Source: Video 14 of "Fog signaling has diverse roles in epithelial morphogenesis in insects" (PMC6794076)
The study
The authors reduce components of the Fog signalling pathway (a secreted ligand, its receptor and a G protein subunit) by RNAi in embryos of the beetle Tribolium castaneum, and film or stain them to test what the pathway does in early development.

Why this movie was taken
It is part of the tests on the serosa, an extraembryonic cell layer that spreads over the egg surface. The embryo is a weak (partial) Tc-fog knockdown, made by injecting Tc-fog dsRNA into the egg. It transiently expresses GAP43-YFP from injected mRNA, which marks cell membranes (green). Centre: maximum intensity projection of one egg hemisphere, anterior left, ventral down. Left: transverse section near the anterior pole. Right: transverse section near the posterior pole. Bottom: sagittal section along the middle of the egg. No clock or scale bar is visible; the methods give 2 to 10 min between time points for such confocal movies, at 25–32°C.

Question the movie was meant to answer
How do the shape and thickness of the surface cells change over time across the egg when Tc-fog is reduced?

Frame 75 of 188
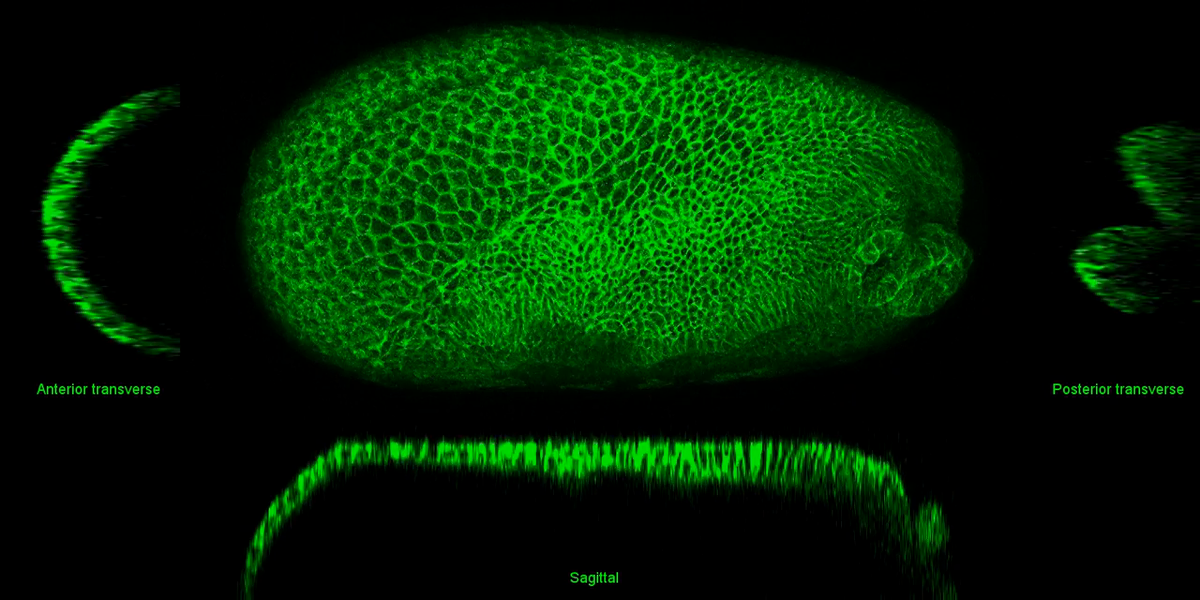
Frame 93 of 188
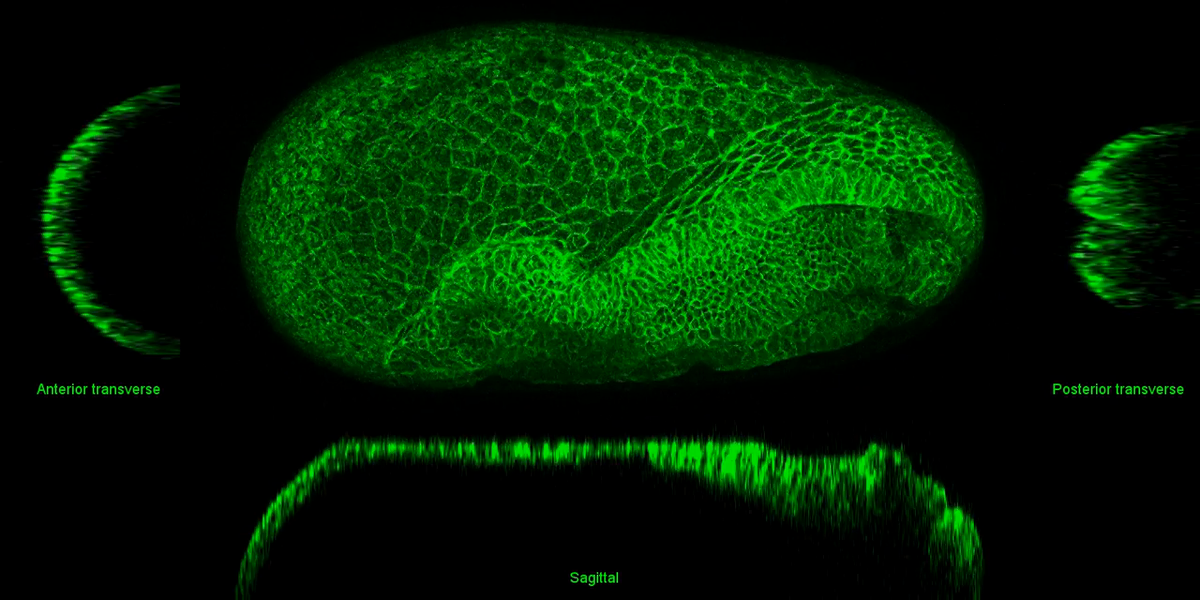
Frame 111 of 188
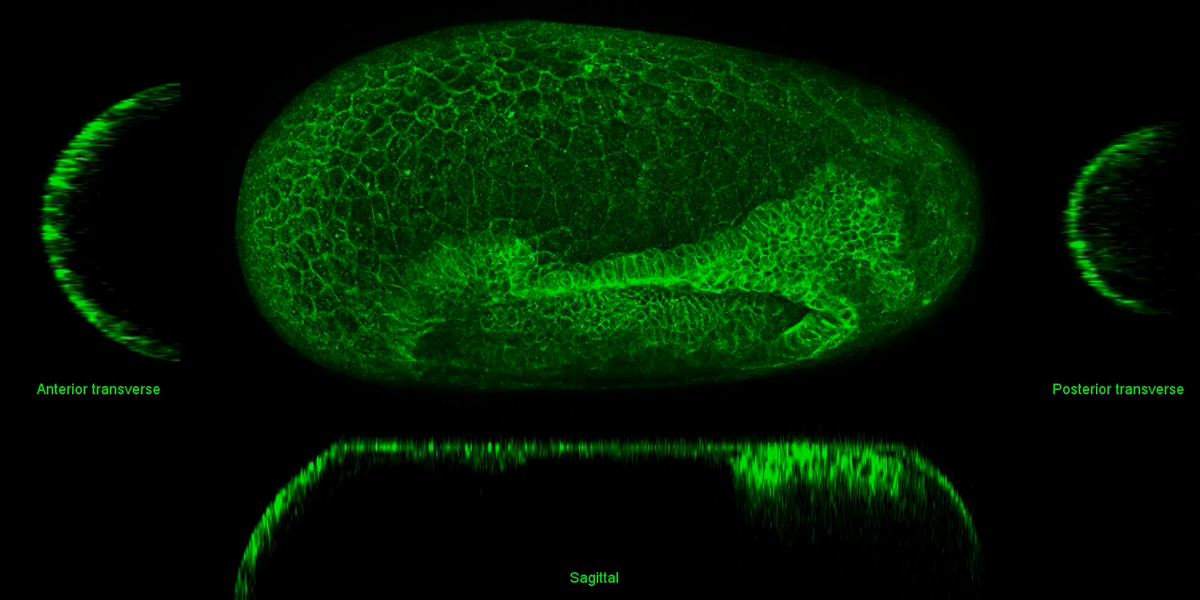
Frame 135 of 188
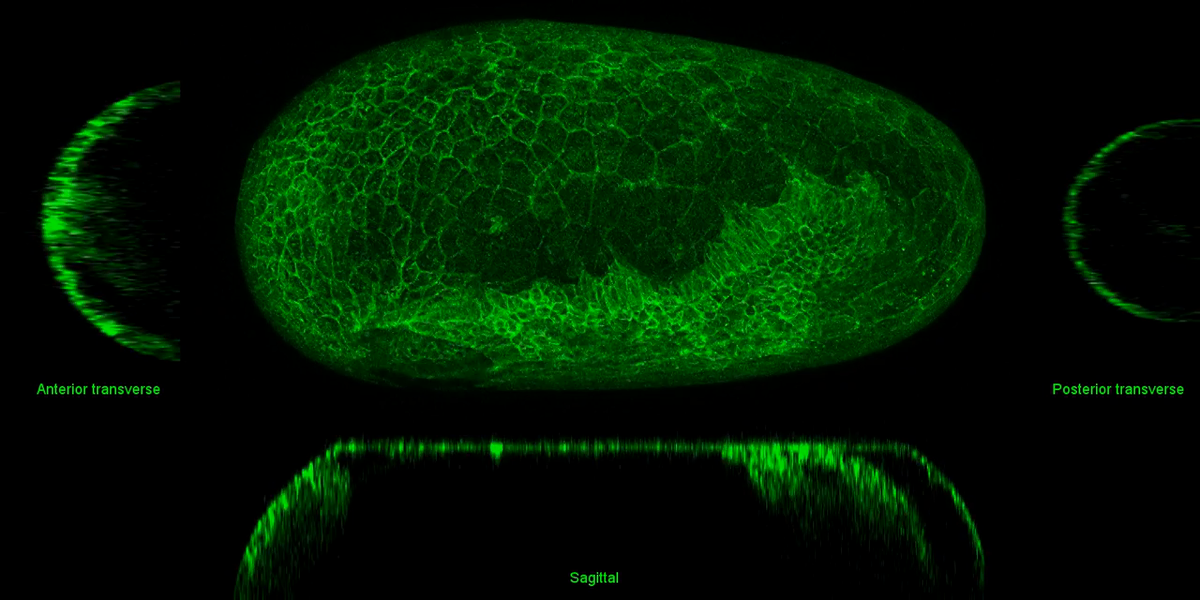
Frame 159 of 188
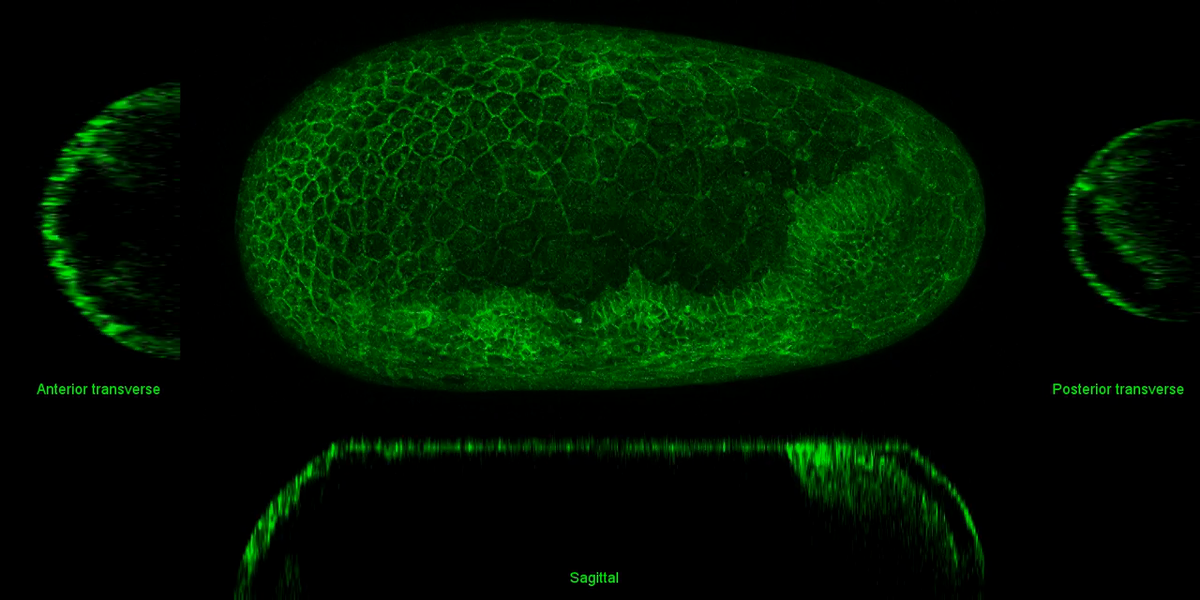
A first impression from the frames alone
Serosal flattening is unequal: anterior cells stay small and thick while central and posterior cells become very broad and thin. Frames show: all surface cells start about equally tall (frame 1). Anterior cells only reach cuboidal or low cuboidal height by frames 75-93. From frame 111 the posterior serosa is a thin single arc and central cells are broad polygons, while cells toward the anterior pole stay smaller with a thicker, beaded outline in section. The difference persists to frame 186, including frames where little inner tissue lies behind the anterior serosa, so it is not a short lag. Known: serosal cells normally go from cuboidal to squamous, and Fog signalling can drive apical cell-shape change in Drosophila. Inference: Fog may be needed for anterior serosal cells to flatten on time or fully, while cells nearer the advancing fold are stretched by pulling and so flatten excessively. Alternatives: an anterior-ventral window normally leaves smaller cells near it; dsRNA may act unevenly; the flat, most visible part of the egg may be pressed by the mounting surface.

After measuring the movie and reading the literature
Weak fog loss makes egg covering thin unevenly
When the Fog signal is partly removed from a beetle egg, the covering cell layer thins unevenly, staying small-celled and thicker at the front while cells further back become very broad; the source paper made this movie to show that, and it plots the effect.

What could not be tested comes first. No control movie opened shows matching sections of both poles, so the thickness difference stands on one knockdown egg. Nothing here changes Fog in the serosa alone or measures tension, so cause inside the tissue is open.

The serosa starts as brick-shaped cells at the front of the beetle egg and thins as it spreads over the whole surface. The first reader noticed that, with weak Fog loss, this thinning is unequal. That is correct. The front layer falls from 32 display pixels to 15-18, while the central roof and the final rear layer reach about 11, probably the resolution limit. The front is still thick when little inner tissue lies behind it. The film holds about 63 real time points.

For cell size I used the cell centres that the authors tracked in Video 13, one egg per condition. At the end, area rises from front to rear with rank correlation 0.85 in the knockdown (64 cells) and 0.46 in wild type (65 cells), and the contrast remains without the curved front fifth (0.77 against 0.26). Following the same cells, knockdown thirds were alike at frame 80 (8.2, 9.2, 8.5) and ended at 9.6, 16.0 and 23.9; wild type ended at 15.2, 17.1 and 16.8.

Some results go against a simple contrast. Wild type passes through a gradient of its own (0.73 at frame 135) before evening out. Automatic outlines did not separate wild type from knockdown in Video 15 (0.40 against 0.49), though they were poor. The fog-only egg in Videos 13 and 15 looks like this same egg, leaving one independent knockdown egg, the fog plus T48 double, which shows the gradient.

The interpretation is partly supported. That weak Fog loss causes uneven final cell area rests mainly on the paper's seven knockdown and eight control eggs. That Fog acts inside front cells, while pulling stretches the rest, is untested; an indirect effect through altered folding remains.

None of this is new. The paper cites Video 14 for exactly this point, plots area against position in Fig. 9C,D, lists the role in Fig. 11 and offers the same mechanism. Its supplements add no serosal data. Later work describes a normal dorsal-ventral size difference in wild type and links anterior fog expression to the pace of cell-shape change. Only the same-cell time course is extra, from one egg per condition, so interest is low.

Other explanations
1. Indirect effect: altered or late folding changes the pull, with no Fog role in serosal cells. Not excluded; the rear excess appears as the fold advances (Video 13 frames 80-95). The fog+T48 egg, without a normal posterior fold, still has the gradient, which speaks somewhat against dependence on that fold. About 35% as main mechanism.
2. Short lag. For: wild type passes through a gradient (ratio about 1.4 at frame 120) and then evens out. Against: knockdown front cells stay at 8.7-9.9 from frame 110 to 160, and rear cells (about 24) exceed any wild-type third (17.1). A long delay beyond the film is not excluded. About 7%.
3. Curvature or mounting: lowers projected area and raises apparent thickness at the rim. Against: the gradient stays (0.77, n=54) without the front fifth, and the paper measured single optical sections. Not excluded for the thickness of the curved poles, which has no control. About 3% for area.
4. Normal regional difference: smaller cells near the ventral window in wild type (PMC7645651) and a weaker AP gradient here. Contributes; about 3% alone.
5. Uneven dsRNA delivery: not testable here; seven eggs do not exclude it if all were injected at one pole. About 5%.

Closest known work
PMC6794076 (opened; the source, nearest): same finding, same movie, endpoint quantification and same proposed mechanism. Left over: only a same-cell time course from 1 egg per condition.
PMC7645651 (opened, passages): wild-type serosa expands unevenly, ventral window-edge cells 29% smaller than dorsal at Stage 3; a dorsal-ventral difference, no Fog knockdown in the passages read.
PMC11274815 (opened, passages): Tc-zen1 dose series; slower amnion cell-shape change presumably partly due to loss of anterior fog expression, citing the source.
PMC6047830 (not opened; opening of abstract): germband cell tracking.

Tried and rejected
First thickness script included caption text in the row range (replaced by). Automatic watershed over-split broad cells and failed on dim wild type; it did not separate wild type from fog in Video 15, so tracked centroids were used (22, 32, 35). Triangle-level correlations (0.74 against 0.23 at frame 160) were replaced by per-cell values with bootstrap, which raise wild type to 0.46. Brightening Video 15 wild type did not make its outlines countable. Image correlation to prove one egg in Videos 13, 14 and 15 gave 0.10 and 0.30 against 0.05 for wild type: inconclusive for Video 13, where identity rests on matching holes seen by eye.

